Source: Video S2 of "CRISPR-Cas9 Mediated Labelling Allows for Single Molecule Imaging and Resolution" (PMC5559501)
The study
The authors use CRISPR-Cas9 to insert a fluorescent tag, mEGFP or the photoswitching protein mEos 3.2, into the α-tubulin gene TubA1B in three human cell lines, so that tagged tubulin is made under the cell's own gene control, and test how well such cells can be imaged by super-resolution methods.

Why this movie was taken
It is part of the live imaging tests. It shows a living Hel 92.1.7 (human erythroleukaemia) cell expressing TubA1B-mEos 3.2; the grey signal reports tagged α-tubulin, the label for microtubules. The cell was recorded continuously at about 100 frames per second for 100 s through a 100x 1.49 NA TIRF objective. This movie is the SRRF (super-resolution radial fluctuation) reconstruction, computed from fluctuations in the raw frames; Video S1 is the averaged version of the same recording. One panel, 100 frames, printed clock 0 to 99 s (about 1 s per frame). Scale bar 5 µm. No drug addition is mentioned during the recording.

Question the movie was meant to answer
What do the tagged microtubules look like in a live cell after SRRF reconstruction, and what, if anything, changes over the recording?

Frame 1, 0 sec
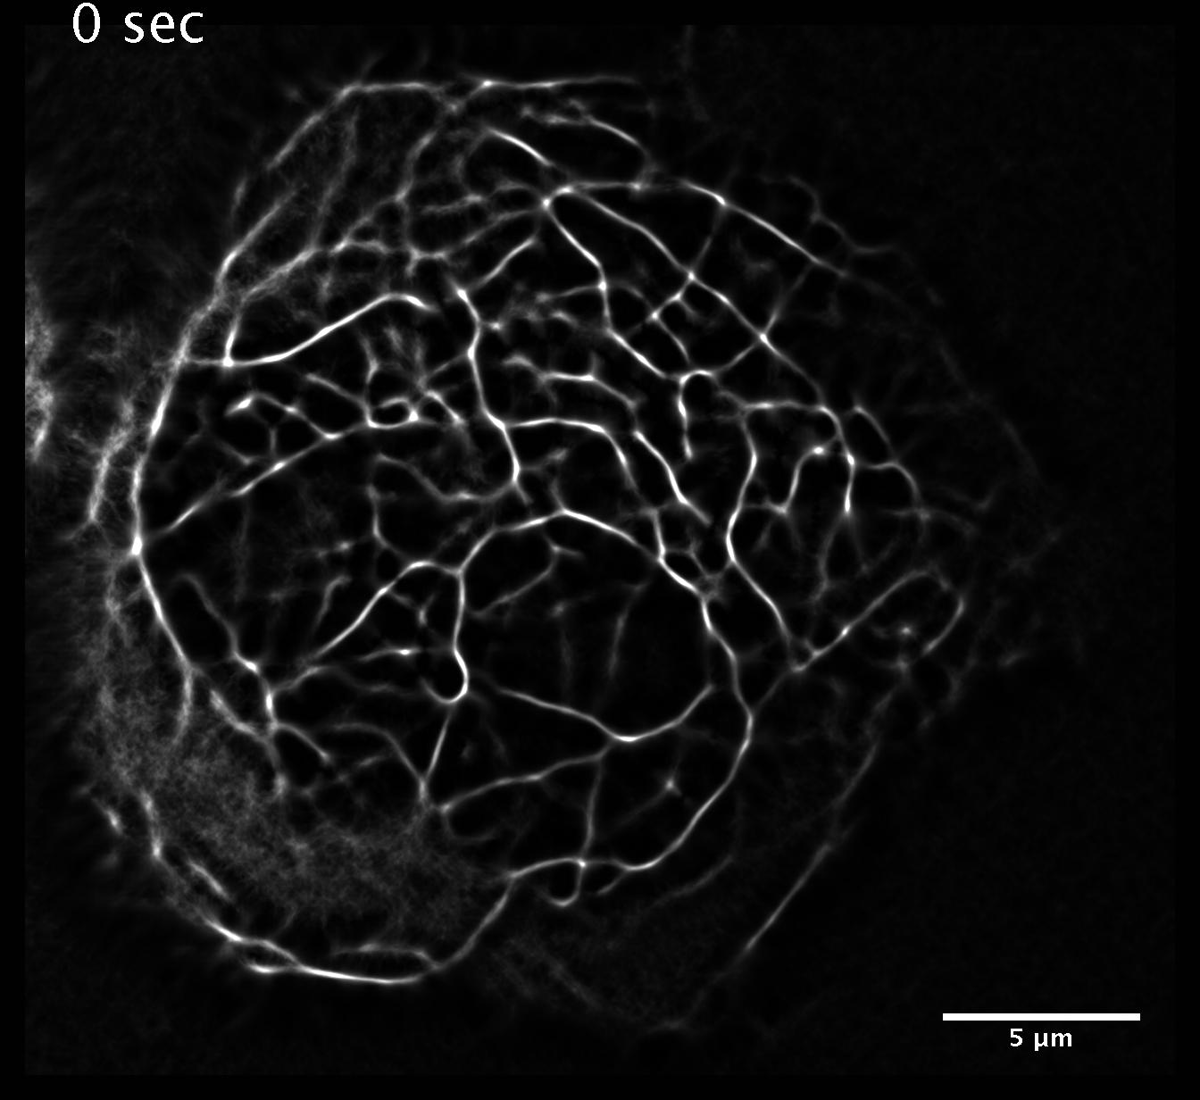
This Hel cell, from a blood-derived leukaemia line, has its microtubules spread as an interlaced cortical web, probably close to the coverslip. Each microtubule is a hollow polymer of α/β-tubulin dimers. In cells generally, plus ends grow by adding GTP-tubulin and abruptly shrink once the stabilising GTP cap is lost, while motors and actin-based forces slide and bend the lattice. Because mEos 3.2 is fused to TubA1B at its own locus, tagged α-tubulin is made under native control and copolymerises with untagged tubulin. The recording asks whether this modest labelling resolves filaments in a living cell, and whether they grow, shrink, move or buckle over 100 s.

At the start the tag is clearly incorporated into polymer: long, continuous filaments cross the cell, and others follow its rounded margin, probably deflected along the cortex. Some arch around, or pass across, smooth dark areas that the averaged version of this recording shows as rounded bodies lacking tubulin signal, probably nuclear lobes or large vacuoles. No centrosomal aster is evident in this plane. Many filaments curve, and one near the centre makes a hairpin about 1 µm wide. Purified microtubules are stiff over millimetres, so such bends imply forces or anchorage within the cell. The apparent branch points are probably mostly crossings, which SRRF can merge into nodes. Hazy signal near one margin may be unpolymerised tubulin or out-of-focus filaments. A single frame cannot show which ends are dynamic.

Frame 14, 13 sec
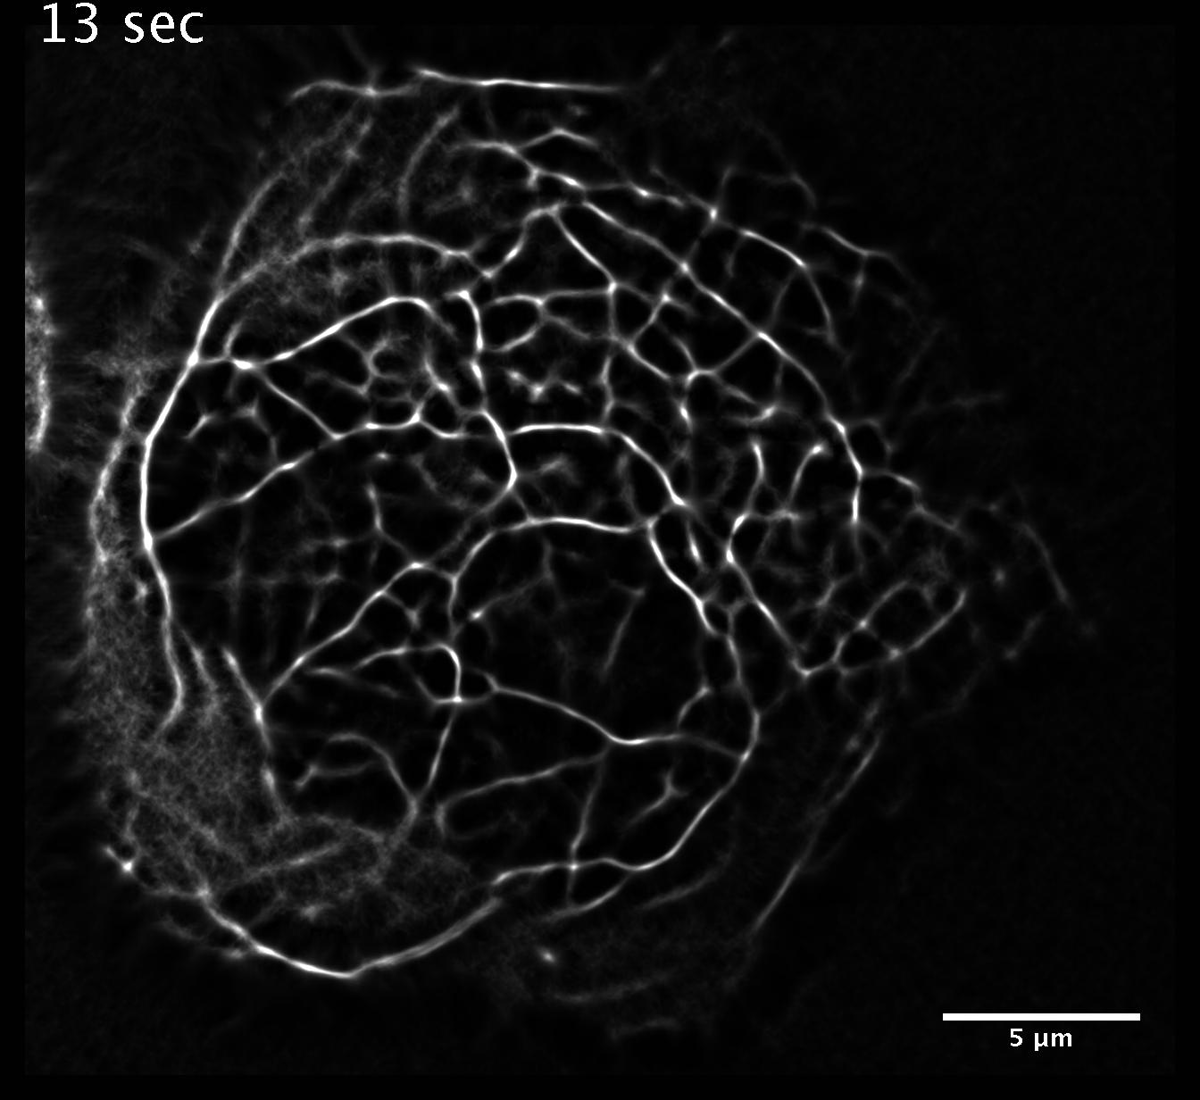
The cell keeps its main microtubules but bends and repositions them within seconds, so over this interval the array changes more by moving existing polymer than by replacing it. The long arches across the middle persist, while the cortical filament along one flank smooths and shifts inward by about 0.2–0.3 µm. Neighbouring stretches barely move, which argues against simple stage drift. Motors sliding microtubules, or cortical actin flow, are probable drivers.

The central hairpin lasts until about 9 s. By 10–11 s its upper limb has parted from the filament above and curves into a neighbouring one, while the lower curve stays where it was, so a crossing probably shifted; the bent stretch itself was not released. A micrometre-sized loop nearby enlarges over the first 4–5 s, then narrows and breaks open by about 9–10 s. These changing contacts support crossings rather than fixed branches. New segments at the far, pointed margin could be plus-end growth or filaments entering the focal plane; no end can be tracked confidently enough to decide.

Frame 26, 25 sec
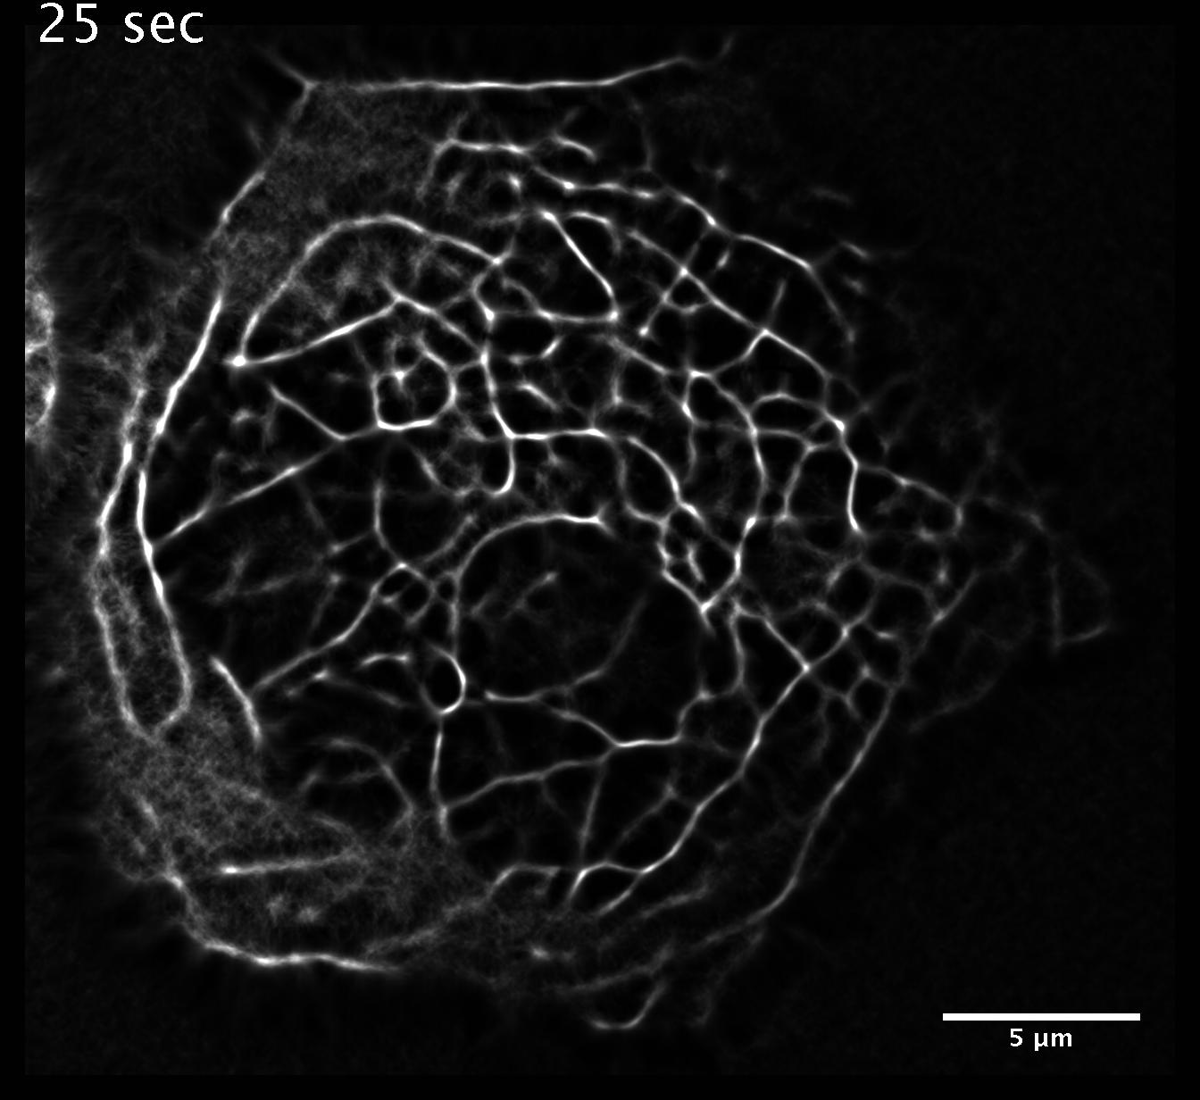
The array is remodelled more strongly, its filaments parting and making new contacts while most of the central framework persists. By about 21 s the long upper arch has detached from the flank filament it joined at 13 s; both survive, so that junction was a contact or overlap, not a branch. Between the arches, small meshes resolve into a ring about 2 µm wide, a tight curvature suggesting that motors or anchorage bend or trap the filaments. The bend left by the central hairpin closes at the same place into an oval loop about 1 µm across by 21–23 s, so that site keeps its tight curvature.

Outside the flank filament, a second one sharpens by 23 s and seems to meet it in a U-turn. That may be one folded microtubule or two adjoining ones, and because haze already lay there, settling into the focal plane is more likely than new assembly.

The central arch loses over 1 µm of its far end late in the interval. Depolymerisation could do this within seconds, but so could severing or lifting out of focus. The oblique filaments near the upper margin give way to haze, which is equally ambiguous. Polymer turnover remains unproven.

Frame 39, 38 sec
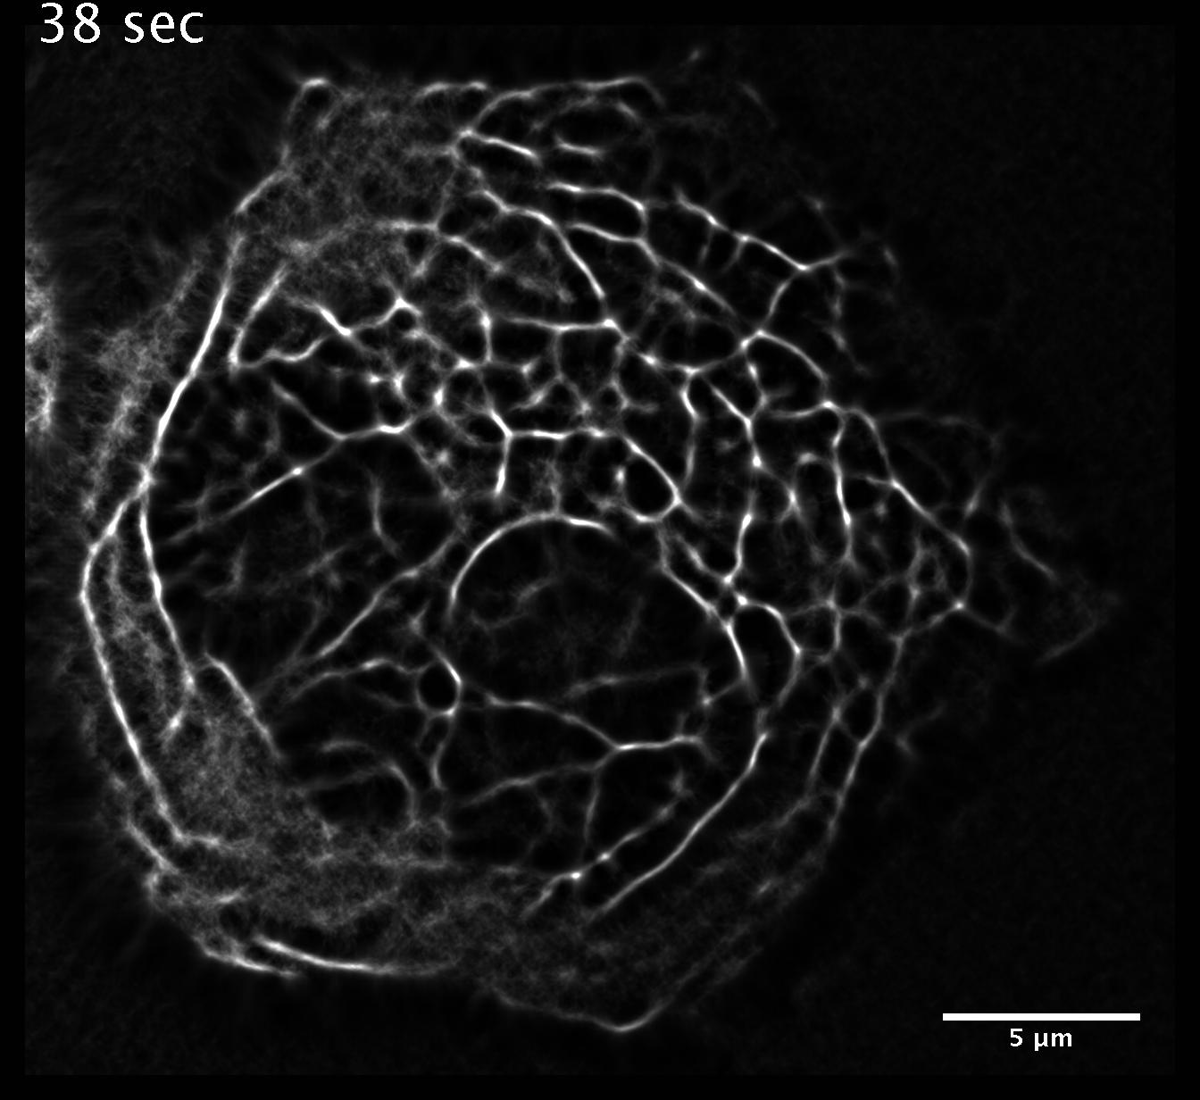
The cell keeps its main framework while filaments bend, separate and realign, again more like repositioning than wholesale turnover. Just inside the flank, a nearly straight microtubule sags and kinks by 32–33 s. Its flank end stays in place, but by 35 s the far half has lost continuity and a separate oblique segment lies across the kink. Buckling under compression is possible, with length fed in by motor sliding or growth, but a contact switch between overlapping filaments fits equally well.

The 2 µm ring opens by 29 s. Its lower edge flattens into a neighbouring filament and the rest breaks into small meshes, arguing against a stably trapped loop. In such dense regions SRRF may invent links, so individual mesh changes are weak evidence.

The U-turn opens by 27 s, and the outer limb then becomes a smooth filament continuing along the lower margin, so two adjoining microtubules now look more likely than one folded one. The taut upper-margin filament gives way to curved pieces after about 29 s, perhaps through lost tension, severing or a focal shift. The central arch's far end stops retreating, so sustained depolymerisation there is unsupported.

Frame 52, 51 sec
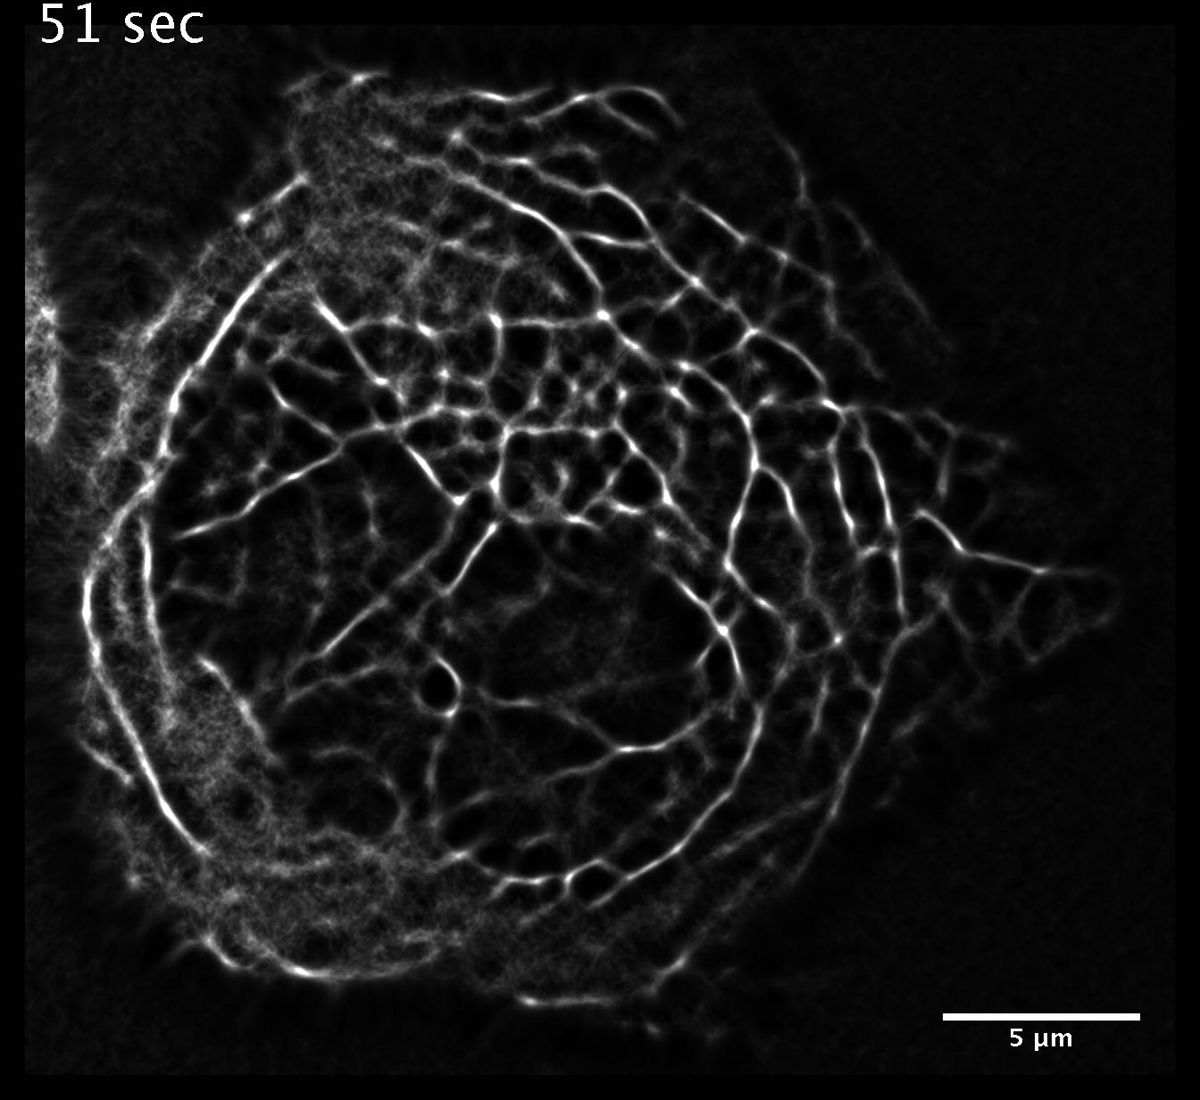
The cell keeps rearranging existing polymer, and its filaments now exchange neighbours along the flank. By about 42 s the inner, hooked filament lies against the flank microtubule. By 47–49 s the flank runs smoothly into this inner course, while the upper marginal stretch is left as a separate strand. That partner switch fits overlapping filaments sliding or moving sideways better than a rigid junction, though which filament continues where cannot be traced.

The central arch flattens and kinks from 42 s, and by 51 s a straight oblique segment and short fragments replace its smooth dome. Its shoulder meets the filament above, so pulling or entanglement there is likely, but severing is not excluded.

Toward the pointed margin, a filament several micrometres long becomes distinct between 44 and 47 s. Plus ends in other cells usually grow at a few tenths of a micrometre per second, so it probably slid, straightened or settled into the focal plane rather than assembling there.

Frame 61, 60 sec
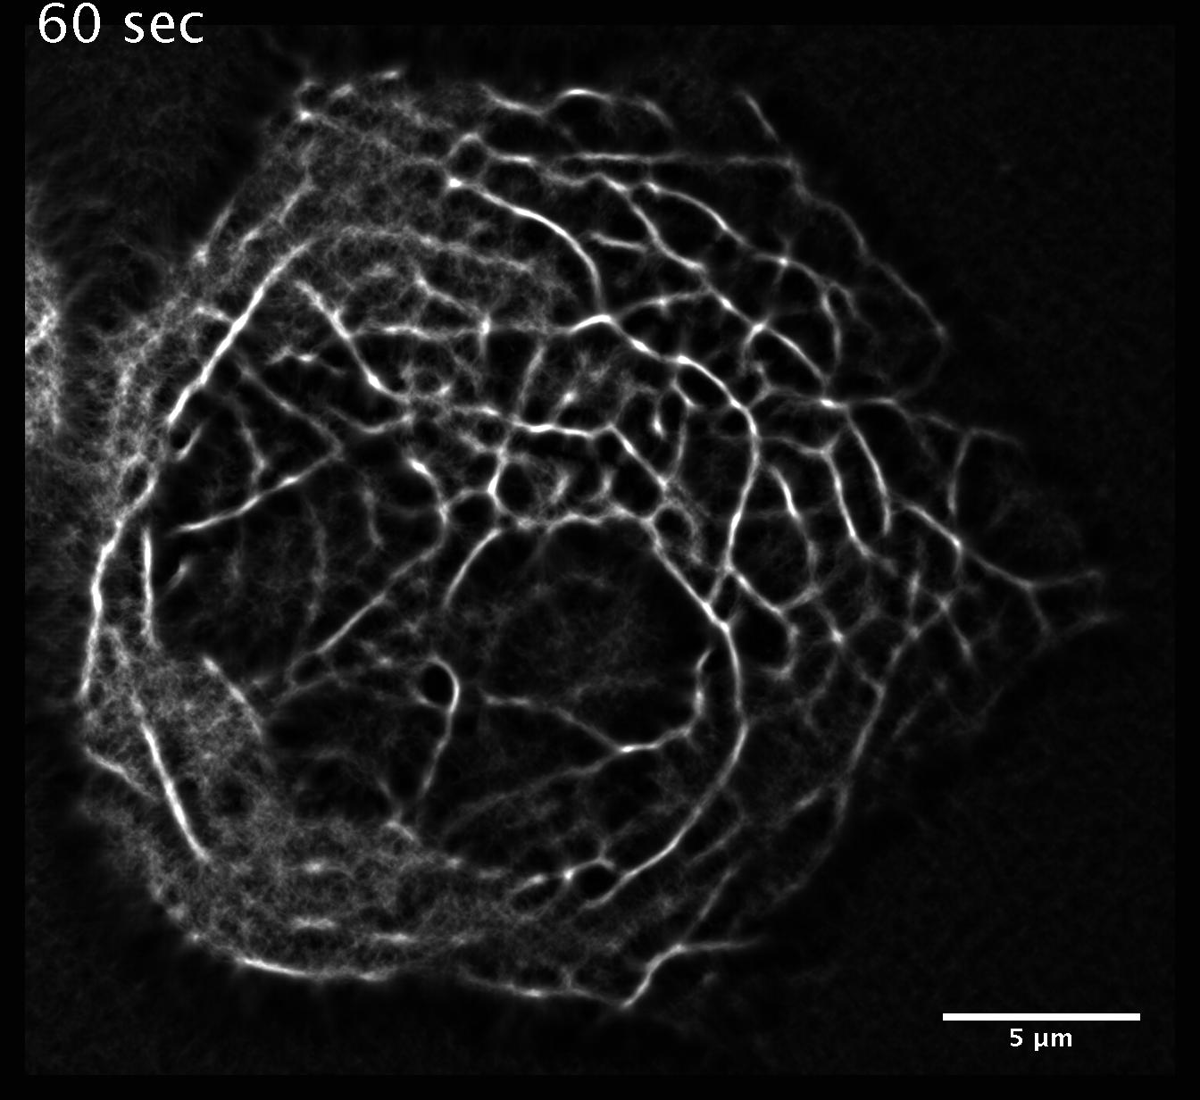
The cell still reshuffles contacts between existing microtubules, but at least one end now advances slowly enough for growth to be plausible. At the lower margin a kinked filament juts outward. Its tip appears by 54 s and gains about another 1 µm by 60 s, within the plus-end growth range known from other cells, though sliding would look similar. In contrast, a straight filament about 6 µm long resolves near the upper margin over only a few seconds, too fast for assembly, so it probably aligned or settled into the focal plane.

The flank array splits at its lower bend from about 54 s, leaving an outer strand and a separate lower stretch, while its upper end curves into a faint arch. The long oblique filament loses continuity midway at 54–56 s, through a lost contact or severing.

The fragments around the central dark region realign into a dome along its rim, which makes wholesale loss of the central arch less likely, though its filaments may have exchanged partners.

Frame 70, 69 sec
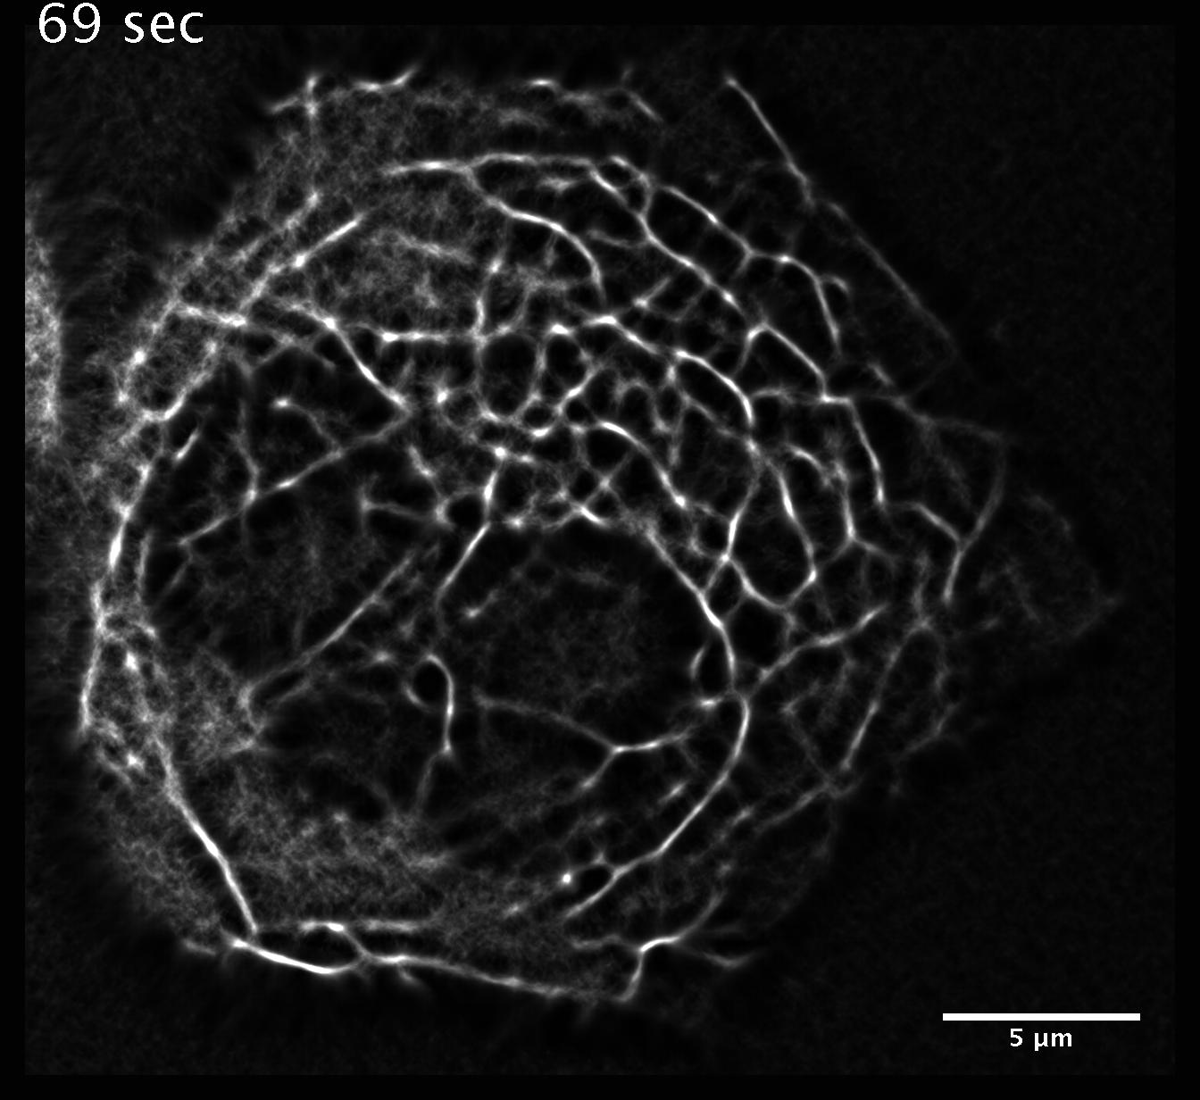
The lower flank filament now offers the cell's most conspicuous end advance, but its uneven pace makes growth only one possibility. Its end stays near the same place until about 63 s, when it curves into a fainter inner filament. By 64 s it has straightened past that contact, and by 69 s it has gained about 2 µm and met the filament along the lower margin. The mean, about 0.3 µm/s, suits plus-end assembly in other cells, yet roughly a third of the gain comes in the last second while the shaft also shifts sideways, so release, sliding or a focal change may contribute. The kinked lower-margin filament does not keep advancing, which weakens the earlier suggestion of growth there.

Elsewhere, contacts still switch faster than polymer could assemble. The smooth upper flank filament turns wavy and breaks up near a crossing by 66–69 s, through compression, severing or a focal shift. As the straight upper filament recedes from the outer strand, that strand's bend straightens, as if a lateral contact were released.

Toward the pointed margin, several micrometres of filament fade at about 64–68 s, so lifting out of the focal plane is at least as likely as depolymerisation.

